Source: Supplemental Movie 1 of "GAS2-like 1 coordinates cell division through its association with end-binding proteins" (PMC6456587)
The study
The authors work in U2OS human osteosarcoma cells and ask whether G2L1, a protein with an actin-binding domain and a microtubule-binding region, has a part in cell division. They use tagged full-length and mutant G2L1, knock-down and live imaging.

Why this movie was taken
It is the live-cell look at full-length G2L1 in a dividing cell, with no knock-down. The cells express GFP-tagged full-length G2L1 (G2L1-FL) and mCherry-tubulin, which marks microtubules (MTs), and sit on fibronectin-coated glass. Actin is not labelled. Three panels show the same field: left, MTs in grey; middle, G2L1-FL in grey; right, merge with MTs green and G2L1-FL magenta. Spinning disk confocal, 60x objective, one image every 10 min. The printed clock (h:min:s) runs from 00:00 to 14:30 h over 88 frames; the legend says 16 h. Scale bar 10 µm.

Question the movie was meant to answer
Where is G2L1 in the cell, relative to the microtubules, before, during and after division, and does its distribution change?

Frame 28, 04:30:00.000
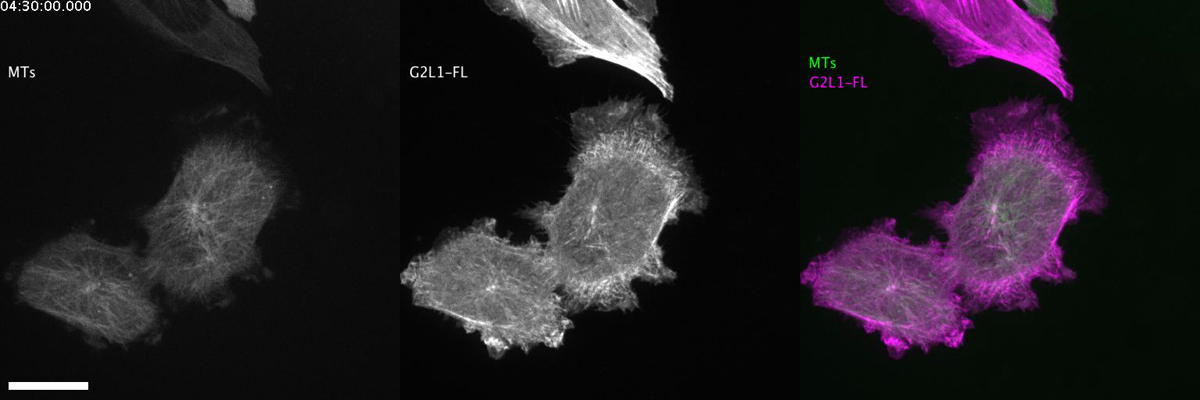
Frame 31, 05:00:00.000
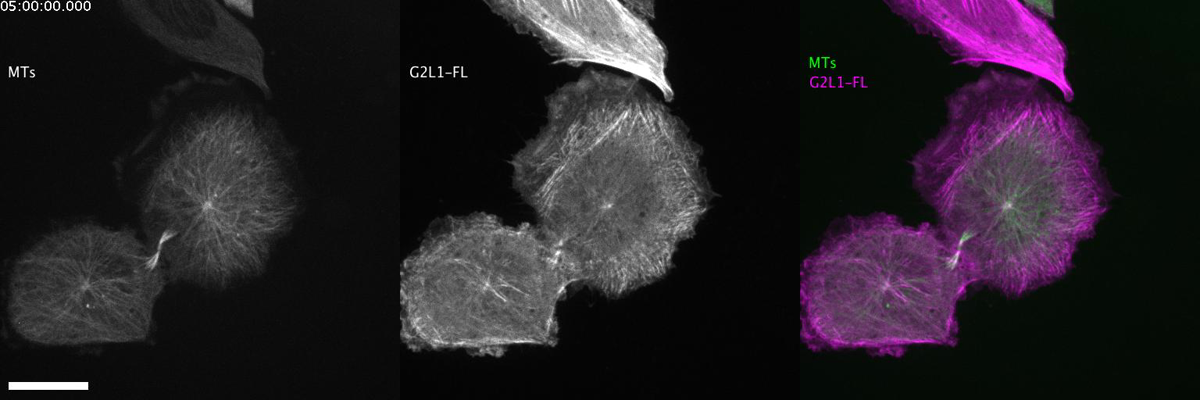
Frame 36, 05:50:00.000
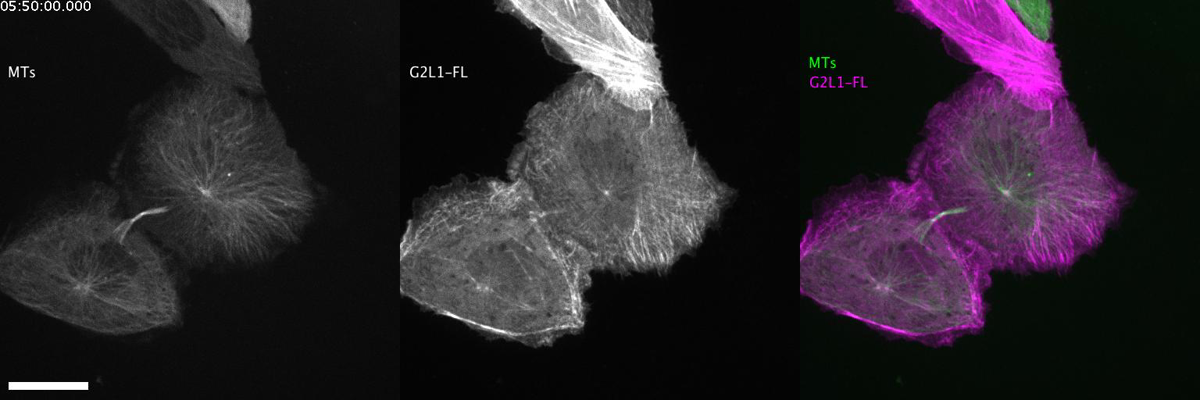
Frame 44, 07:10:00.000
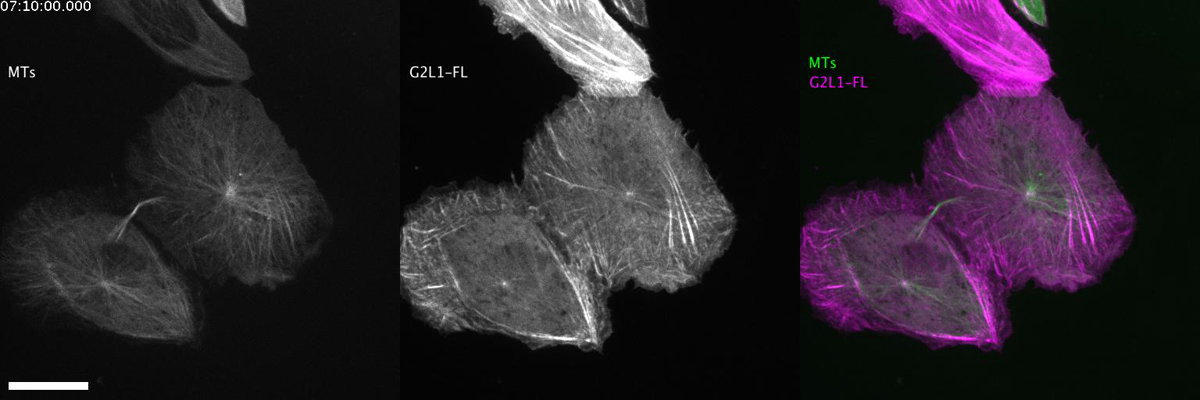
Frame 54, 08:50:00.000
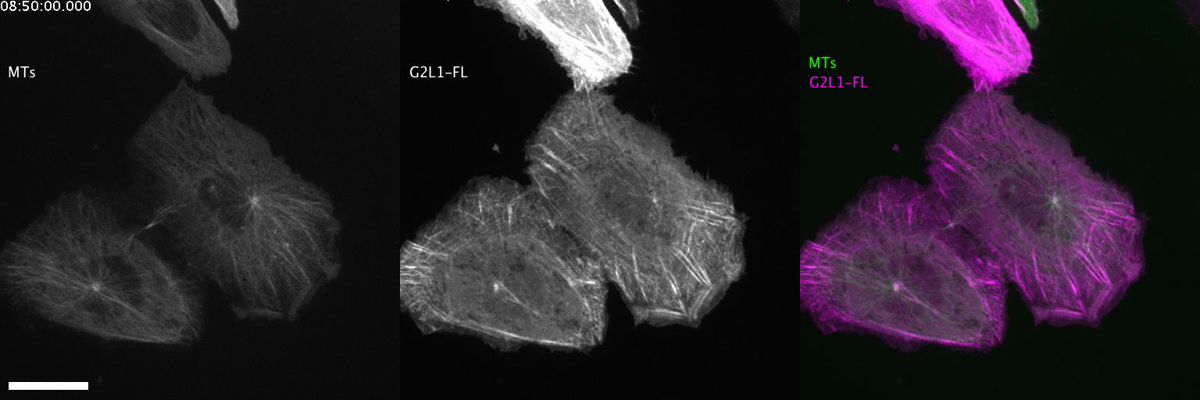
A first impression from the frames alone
A G2L1 strand links the centrosome to stress-fibre-like bundles while the centrosome moves toward them. Seen: by 07:00-07:10 a thin G2L1 strand runs from a bright tapered peripheral end, through or very near the centrosome, and on toward the thick bundles of the opposite flank. At 07:50 a sharply kinked G2L1 line leaves the centrosome and runs along the former course of those bundles, and at 08:10 a ray still reaches toward remaining fibres. Between about 06:30 and 08:10 the centrosome shifts by several µm toward that flank, while the cell's opposite edge moves little. Known: G2L1 has actin-binding and microtubule-binding regions. Inference: G2L1 may mark, or make, a mechanical connection between centrosomal microtubules and contractile bundles that helps position the centrosome. The earlier notes treated the strand and the rays separately and did not consider centrosome movement.

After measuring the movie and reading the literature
Centrosome briefly leaves the centre of one cell
In one of two daughter cells the centrosome moves about 5 µm and briefly sits off the cell centre, near bundles of the protein G2L1, but most of the off-centre shift along that direction comes after the thin G2L1 strand has gone, and the movie cannot show what moved it.

The tests that would settle cause (cutting the strand, labelling actin, imaging in depth, removing G2L1) cannot be run on this movie, and there is no second movie. What follows rests on one event in one of two daughter cells.

Seen. After division, the daughter beside the bright neighbour forms a thin G2L1 strand from its upper-left flank. It appears at frame 40, points straight at the centrosome at 42-43 and is gone by 46. Continuity up to the centrosome is clear in one of six frames. A fainter spoke runs on toward the thick bundles at 43-44, and in all eight frames 46-53 the strongest spoke lies on that side. Over frames 40-50 the centrosome moves 5.2 µm.

How much is real movement inside the cell? The reader compared one edge. That edge moved 1.9 µm, but others moved 2.5 to 4.6 µm. Against the whole outline, the centrosome still moved 3.0 µm right and 2.4 µm up. So changing shape explains a minority of the rightward shift, and my first draft, which said it explained most, was wrong. The timing matters: during the strand (40-46) the rightward part in the cell frame is 0.7 µm, with 1.8 µm upward; after it has gone (46-50) it is 2.3 µm. It is recentred in x, not in y, by frame 60.

Does the G2L1 geometry predict movement? Evidence is mixed. For: in the cell frame, 11 of 12 overlapping steps starting at 40-51 go toward the strongest spoke, and the wider test is borderline (fraction 0.06). Against: the next seven steps go away six times; the sister moves away from a strong spoke at 53-60 and overall is 17 toward, 25 away; lab-frame tests are null; and losing the strand causes no recoil or clear slowing. Spokes follow the aster, so agreement would not prove pull.

Known. The source paper prints stills of this cell, places G2L1 at the centrosome and stress fibres, and models it attaching astral microtubules to cortical actin while daughters spread. G2L1 guiding microtubules along stress fibres is known, as is centrosome shifting by dynein, aster asymmetry and actomyosin. What remains new is a single measured off-centre excursion beside G2L1 bundles.

Verdict. The geometry is partly confirmed and the excursion is real in the plane imaged. Pull by the thin strand is unlikely; a contribution from bundles and spokes cannot be told from ordinary aster repositioning, which I favour at about 65%.

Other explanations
A. G2L1 spokes or bundles pull the centrosome. For: 11 of 12 cell-frame steps toward the strongest spoke at 40-51 (which spoke is strongest changes from frame to frame); spokes on the bundle side 8 of 8 frames at 46-53; bundles 3-4 µm away at 46-48. Against: sister moves away; from 52-58 the first daughter moves away in 6 of 7 steps although spokes remain; spokes may follow aster geometry. About 20% for 46-50; about 10% for the thin strand.
B. Pure centring with a changing outline. Came out against for the whole window: it explains about 42% of the rightward shift. About 10% as full account.
C. Strand overlaps the centrosome in projection without contact. Clear continuity in only 1 of 6 frames, single plane. About 50%.
D. Strand is microtubules, not actin. MT/G2L1 high-pass ratio on the strand is low, 0.08-0.16. About 15%.
E. Tubulin on bundles is bleed-through. Ratio rises 0.11 to 0.29 over frames 41-48, not constant, so unlikely as full account.
F. Stage drift. Edges of the same cell and the two centrosomes move differently; not the main cause.
G. Nucleus pushes or rotates the centrosome. Not tested; nucleus tracking failed.

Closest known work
PMC6456587 (source, opened): nearest. Same cell; G2L1 at centrosome and stress fibres; model of astral microtubules attached to cortical actin by G2L1. Differs: no strand, no centrosome tracking.
PMC4058111 (opened in passages): G2L1 guides microtubules along stress fibres; no centrosome positioning in the passages read.
PMC7348834 (opened in passages): review of centrosome centring and shifting by dynein, microtubules and actomyosin; not G2L1.
PMC7262599 (opened in passages): actin in prophase centrosome positioning; other stage.
PMC6831992, PMC7791176 (opened in passages): Gas2L1 neurons and family review. PMC4714978 (abstract only): centripetal flow and fusion of arcs into thick bundles.
PMC7199859 (GAS2L1 disjunction) could not be opened; Au et al. 2017 known only through citations.
Left as new: one measured off-centre excursion beside G2L1 bundles in one daughter.

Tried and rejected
My first reading, that the shift mostly follows changing cell shape, failed its own check: it used the x-offset alone and overlooked the vertical drift and the 58% of rightward shift left over at 40-50. Watershed split merged the daughters in some frames; replaced by a hand-drawn line, with 60 perturbations and a fixed line. Frame 43 has an outlying centroid. Nucleus finding failed at 38 and 42-46. Sister tracking before frame 43 jumps and carries no weight. Row-peak bundle distance failed in most frames; nearest-ridge distance used only at 45-48. Spoke steps overlap in time, so counts are not independent.

